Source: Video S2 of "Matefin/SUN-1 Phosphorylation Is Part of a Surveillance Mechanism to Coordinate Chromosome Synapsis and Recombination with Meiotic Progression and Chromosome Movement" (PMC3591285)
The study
The authors ask what phosphorylation of SUN-1, an inner nuclear envelope protein that is part of the bridge linking chromosome ends to forces in the cytoplasm, does during meiotic prophase in the C. elegans germline. They replace the phosphorylated residues in its nuclear N-terminal part and examine the mutant worms.

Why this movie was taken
It shows live transition zone (leptotene/zygotene) nuclei in the gonad of sun-1(allA) hermaphrodites, in which all residues found to be phosphorylated are changed to alanine. The transgene is a single copy, tagged with GFP, in the sun-1(ok1282) deletion background. The grey signal is SUN-1::GFP; chromatin is not labelled. Earlier work showed that normal SUN-1 lies in the nuclear envelope and, at this stage, also gathers in aggregates at attached chromosome ends. Single panel, labelled sun-1(allA)::gfp, 2D-plotted (flattened); one frame every 5 s for 3 min. Video S1 is the sun-1(wt) control. No scale bar or clock is visible in the frames shown, and the gonad's orientation is not stated.

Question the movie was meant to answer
How is non-phosphorylatable SUN-1 distributed in these nuclei, and does its distribution change over time?

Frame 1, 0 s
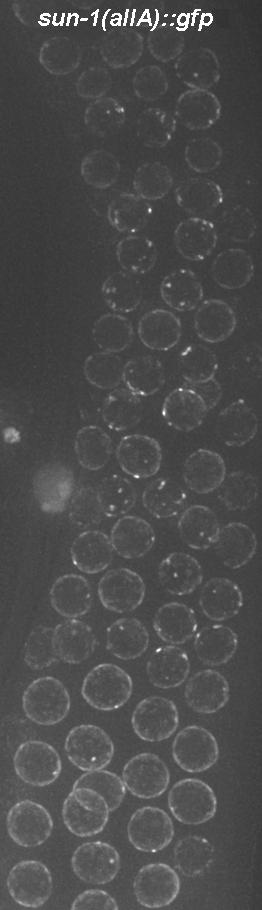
The germline nuclei here are entering meiotic prophase, when each chromosome must find its homologue. In earlier work on the worm, one end of each chromosome, the pairing centre, attaches to the nuclear envelope beneath SUN-1. SUN-1 spans the inner membrane and binds the KASH protein ZYG-12 in the outer membrane, which connects to dynein and microtubules. Cytoplasmic forces can then move chromosome ends along the envelope, and SUN-1 gathers into mobile aggregates at the attached ends. SUN-1's nuclear N-terminus is phosphorylated as this begins. Here the identified sites cannot be phosphorylated, so the movie asks whether aggregates still form and how they behave.

The mutant protein still reaches the nuclear envelope, since SUN-1::GFP outlines almost every nucleus. It can also concentrate locally: many nuclei carry one to several bright foci or short patches on the rim, and spots inside an outline probably lie on envelope above or below. Phosphorylation at these sites is therefore not strictly required for SUN-1 to cluster. Nuclei differ, though, and toward one end of the field the larger ones have mostly even rims with few foci, perhaps reflecting a different stage. With chromatin unlabelled, attachment of chromosome ends at these foci is only inferred, and one frame cannot show their movement.

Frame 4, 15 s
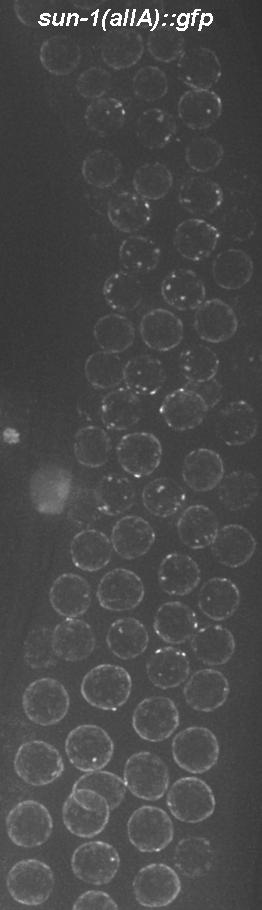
The SUN-1 aggregates are mobile, so the non-phosphorylatable protein probably still couples to cytoplasmic force, most likely through ZYG-12 and dynein. In one mid-field nucleus, a long SUN-1 patch on the rim stretches along the envelope by 10 s and resolves into separate foci by 15 s. In its neighbour, a streak near the rim gives way to several distinct spots by 10 s. Patches therefore seem to be several aggregates that gather and disperse within seconds, as expected if chromosome ends meet and part, though flattening can also make foci overlap.

Foci change arrangement within nuclei whose outlines barely shift, so gonad drift cannot explain this. Activity is uneven: an adjacent nucleus keeps its brightest foci almost in place, and the few foci on the larger, even-rimmed nuclei hardly move. That fits a difference in stage or in force applied. Whether this motion is slower or shorter-lived than in wild type needs the control.

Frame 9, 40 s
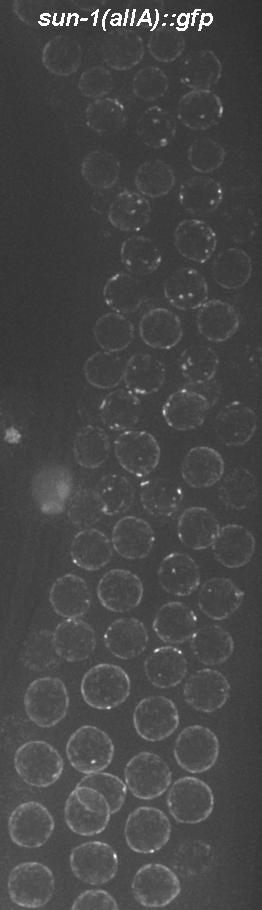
SUN-1 aggregates keep sliding, meeting and regrouping, so their mobility is sustained for at least 40 s without phosphorylation at these sites. Where two mid-field nuclei abut, a string of separate foci draws together after 15 s into a compact cluster, and by 35 to 40 s it forms one short patch. In a nearby nucleus, a patch lingers and reorients for about 20 s, then shifts about a third of the nuclear diameter between 35 and 40 s and comes to lie along the rim. Such pauses and sudden runs fit intermittent motor pulling, probably by dynein, better than diffusion alone.

Some foci stay put: one bright spot holds its place on the rim of the nucleus between these two sites, while a neighbouring even-rimmed nucleus forms no distinct foci. Farther along, one envelope looks briefly pointed at a focus at 40 s, perhaps pulled outward, though a single frame is weak evidence. Whether the clusters hold paired chromosomes cannot be judged without labelled chromatin.

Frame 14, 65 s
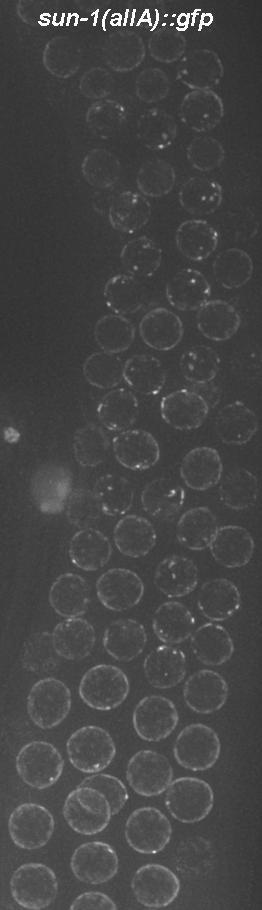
The SUN-1 aggregates are still being moved, and the envelope itself now shows signs of load. In one mid-field nucleus, foci along one side of the rim gather at 50 s into a bright spot at the tip of a pointed bulge. By 55 s the envelope is round again, and the foci then spread back along it. This strengthens the earlier hint of outward pulling: cytoplasmic force, probably dynein acting through ZYG-12, seems to reach the mutant SUN-1 and then let go.

Clusters remain reversible. The patch where two nuclei abut breaks into separate foci by 50 to 55 s, and a compact spot is back by 65 s. In a nearby nucleus, a bar-shaped patch barely moves until 45 s, then turns and creeps off the rim. Between 60 and 65 s it appears to run about half a nuclear diameter in one step and arrives beside a second aggregate, which stretches into a streak. The neighbouring even-rimmed nucleus still forms no distinct foci, so activity continues to differ between nuclei.

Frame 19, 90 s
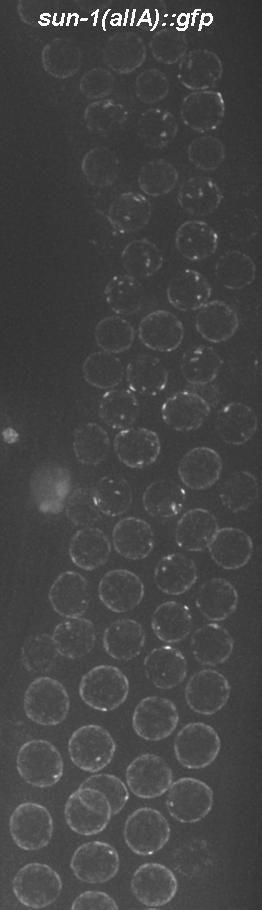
Attached-looking SUN-1 aggregates still alternate between holding and sudden runs, now 90 s into the recording, so the non-phosphorylatable protein sustains motor-like movement without visible decline. In the mid-field nucleus where two aggregates had approached each other, the inner one splits at 70 s but stays put until 75 s. By 80 s it appears to have jumped about half a nuclear diameter to another part of the envelope. It then lies on the same side as its partner, but the two remain separate at 90 s, so coming close does not commit aggregates to merge.

Nearby, a rim patch elongates by 80 s, then compacts as it slides along the envelope. Foci in the adjoining nucleus spread to opposite sides, perhaps drawn along different microtubules. A previously faint nucleus shows a bright, bar-shaped patch by 85 s.

The nucleus that bulged at 50 s now lengthens as a whole, to about 1.2 times as long as wide by 85 to 90 s. The end away from its aggregates is pointed although no bright focus lies there, so a pull on an aggregate, a weakly marked attachment or pressure from a neighbour could all be responsible. The even-rimmed neighbour remains without distinct foci, and single foci on larger nuclei stay nearly still, again suggesting that nuclear stage or state governs mobility.

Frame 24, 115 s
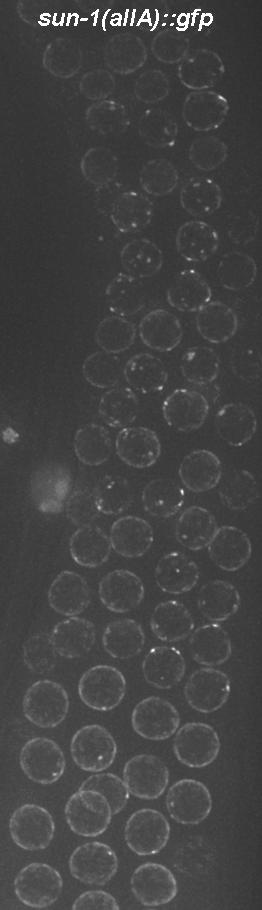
A load on the mutant SUN-1 again deforms the nuclear envelope, and this time the pull is seen to persist. In a mid-field nucleus, a bright focus sits at the tip of a small bulge at 95 s, and the bulge is sharper at 100 s. It subsides by 105 s, and by 110 s the rim is round while a focus near the same site lies inside the outline. If it is the same aggregate, it has slid onto the upper or lower envelope. A motor such as dynein probably pulled outward through ZYG-12 for 5 to 10 s, then released or changed direction.

In a nearby nucleus, three foci crowd together at 100 s. By 105 s one lies well away from the rim, about 0.4 nuclear diameter off, while the other two stay on the rim, string out by 110 s and draw up again into an elongated spot with a weaker one beside it by 115 s. Closer to the larger nuclei, two separate aggregates lie about 0.4 nuclear diameter apart at 90 to 95 s, then move apart along the rim to nearly 0.6 by 110 s, so movement extends there too. The even-rimmed neighbour still forms no foci.

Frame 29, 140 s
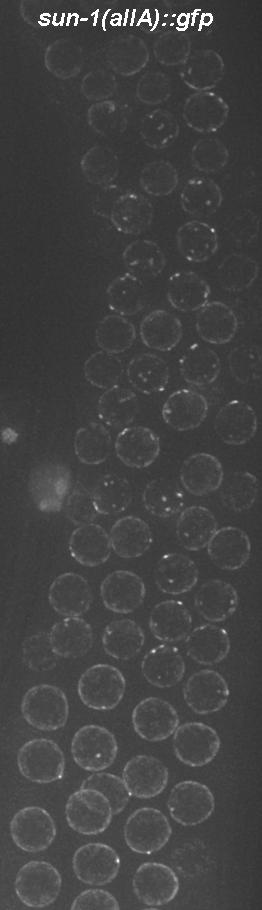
The SUN-1 aggregates are still moving at 140 s, and foci on one nucleus move independently, so force probably acts on individual attachments rather than rolling the whole nucleus. On one mid-field nucleus, a pair of rim foci holds its place while another slides along the envelope from about 130 s and comes to lie just inside the outline. On its neighbour, a focus travels gradually over nearly half a nuclear diameter between 115 and 135 s, while a cluster on the opposite side stays nearby.

Speeds differ too. Elsewhere, a patch stretches at 120 s, becomes a compact spot farther along the rim by 125 s, then holds for 15 s, probably a brief motor run followed by stalling or anchoring. Two rim foci on another nucleus converge at 125 s, appear as one at 135 s and are separate again at 140 s, so their contact is transient.

The even-rimmed neighbour still lacks distinct foci. Two larger nuclei show foci shifting toward the rim. On one of them, a focus that lay just inside the outline reaches it between 135 and 140 s, where the envelope now forms a small corner, so these foci are less mobile but may also come under load.

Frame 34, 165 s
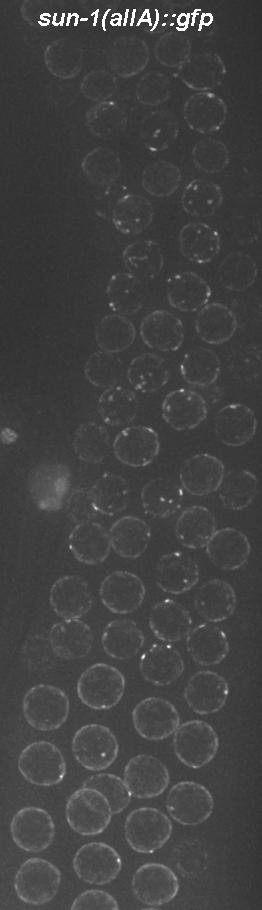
An outward pull now deforms one of the larger, otherwise quiet nuclei. Its single SUN-1 focus sits at the tip of a bulge that is sharpest at 150 s, standing out by about a tenth of the nuclear diameter, and that flattens by 160 to 165 s as the focus returns to a rounded rim. The bulge lasts longer than the earlier ones, about 10 to 15 s. A focus that hardly moves can thus still be coupled to cytoplasmic force, probably through ZYG-12 and dynein. Single foci on the other large nuclei remain nearly still.

Elsewhere, long holds are broken by runs shorter than one frame. On one nucleus next to the even-rimmed one, a rim focus shifts only about an eighth of a nuclear diameter between 160 and 165 s. On the nucleus beside it, a focus away from the rim jumps about a third of a diameter in the same step. One rim focus moves slightly in the same direction, but a patch on the opposite rim stays put, so turning of that nucleus is not the whole explanation.

On a third nucleus, one bright aggregate travels away along the rim while two others meet at 150 to 155 s and separate again by 165 s, so forces probably act on each attachment separately. A bright rim focus next door holds throughout. Far from the larger nuclei, another envelope looks drawn out toward a focus around 160 s.

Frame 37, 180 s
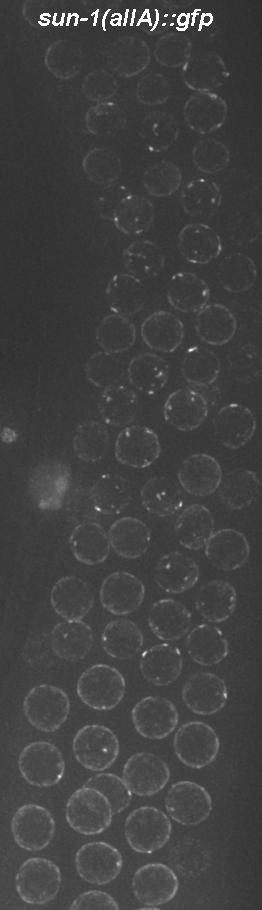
The mutant SUN-1 aggregates are still moving when the recording ends at 180 s, now with both a coordinated shift and a fast run. In one mid-field nucleus, several foci clustered on one side drift together across the envelope, by about half a nuclear diameter in 15 s. The outline stays put, so the nucleus may be turning, but one focus left at the rim as the group spreads suggests separate pulls too. In its neighbour, a rim patch compacts at 170 s and splits at 175 s. By 180 s that side is bare and a bright bar lies on the rim about a sixth of a turn away, where only a small focus lay at 175 s. If it is the same material, a motor probably carried it there within 5 s and gathered it with that focus.

Other foci hold, the even-rimmed nucleus still forms none, and the large nuclei are quiet again. Thus phosphorylation at these sites is not required for SUN-1 to reach the envelope, cluster or move over 3 min. Normal speed, duration and homologue pairing remain untested here.

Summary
In early meiotic prophase, chromosome ends attach to the nuclear envelope under SUN-1. Earlier work shows that SUN-1 joins ZYG-12 and dynein to move them, helping homologues find each other. Here the non-phosphorylatable SUN-1 lined the envelope and formed bright aggregates from 0 s, which probably mark attached ends, although chromatin was unlabelled. Aggregates were rearranging by 15 s: they slid along the envelope, met, merged into patches and separated. Long holds alternated with sudden runs, including apparent jumps of about half a nuclear diameter at 60–65 s and 75–80 s and a move of about a sixth of a turn between 175 and 180 s. Foci on one nucleus often moved independently, so force probably acts on individual attachments. Envelopes bulged at foci at 50 s, at 95–100 s and, on one large nucleus, at 145–155 s, then rounded up, consistent with an outward pull and release. Activity was uneven throughout. Larger, mostly even-rimmed nuclei kept few, mostly nearly still foci, and one mid-field nucleus formed none. The rate of rearrangement showed no decline by 180 s.

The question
Non-phosphorylatable SUN-1 lies around the nuclear envelope and also gathers into one to several foci or patches in many nuclei (0 s). Its distribution changes within seconds: patches form and disperse (10–15, 40, 50–65 s), and foci shift along the envelope (65, 80, 125, 165, 175–180 s). The general pattern, rim plus aggregates in many nuclei, lasts throughout. The movie answers both parts clearly in qualitative terms. It answers only partly whether this is normal. In the wild-type control (Video S1), aggregates also rearrange from one frame to the next, but they stand out more strongly from a fainter rim and more often form large patches. One gonad of each genotype cannot show whether that difference comes from the mutation, and speed and aggregate number still need tracking. Flattening obscures some paths, and 5 s intervals miss fast steps. Three minutes cannot show whether the mobile stage lasts a normal time; later work reports that SUN-1 phosphorylation is needed for movement to persist (PMC6823321).

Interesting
1. Envelopes bulged briefly at foci (50 s, 95–100 s, 145–155 s), and one nucleus lengthened to about 1.2 times its width (85–90 s), pointed where no bright focus lay. Force may pass through the mutant bridge and deform the membrane, as described for normal SUN-1 (PMC2991264). I am confident of the bulges, less sure of their cause. Image faster in three dimensions with a membrane marker, and deplete dynein or depolymerise microtubules.

2. Close neighbours differed: one mid-field nucleus formed no foci for 3 min beside active ones. The control also has focus-free nuclei beside active ones, so this is probably not peculiar to the mutant. Entry into or exit from the mobile state may be set nucleus by nucleus. The difference is clear, its meaning a guess. Label chromatin and stage markers, follow nuclei for longer and compare their frequency with wild type.

3. Large nuclei kept single, mostly near-stationary foci, yet one was at the tip of a bulge at 145–155 s, so a still focus can be under load. The control's large nuclei also carry one or two such foci. These could be an anchored end, opposed pulls or a centrosome-associated site. I am confident of the low mobility, not of the identity. Co-label pairing-centre proteins such as HIM-8, centrosomes and ZYG-12.

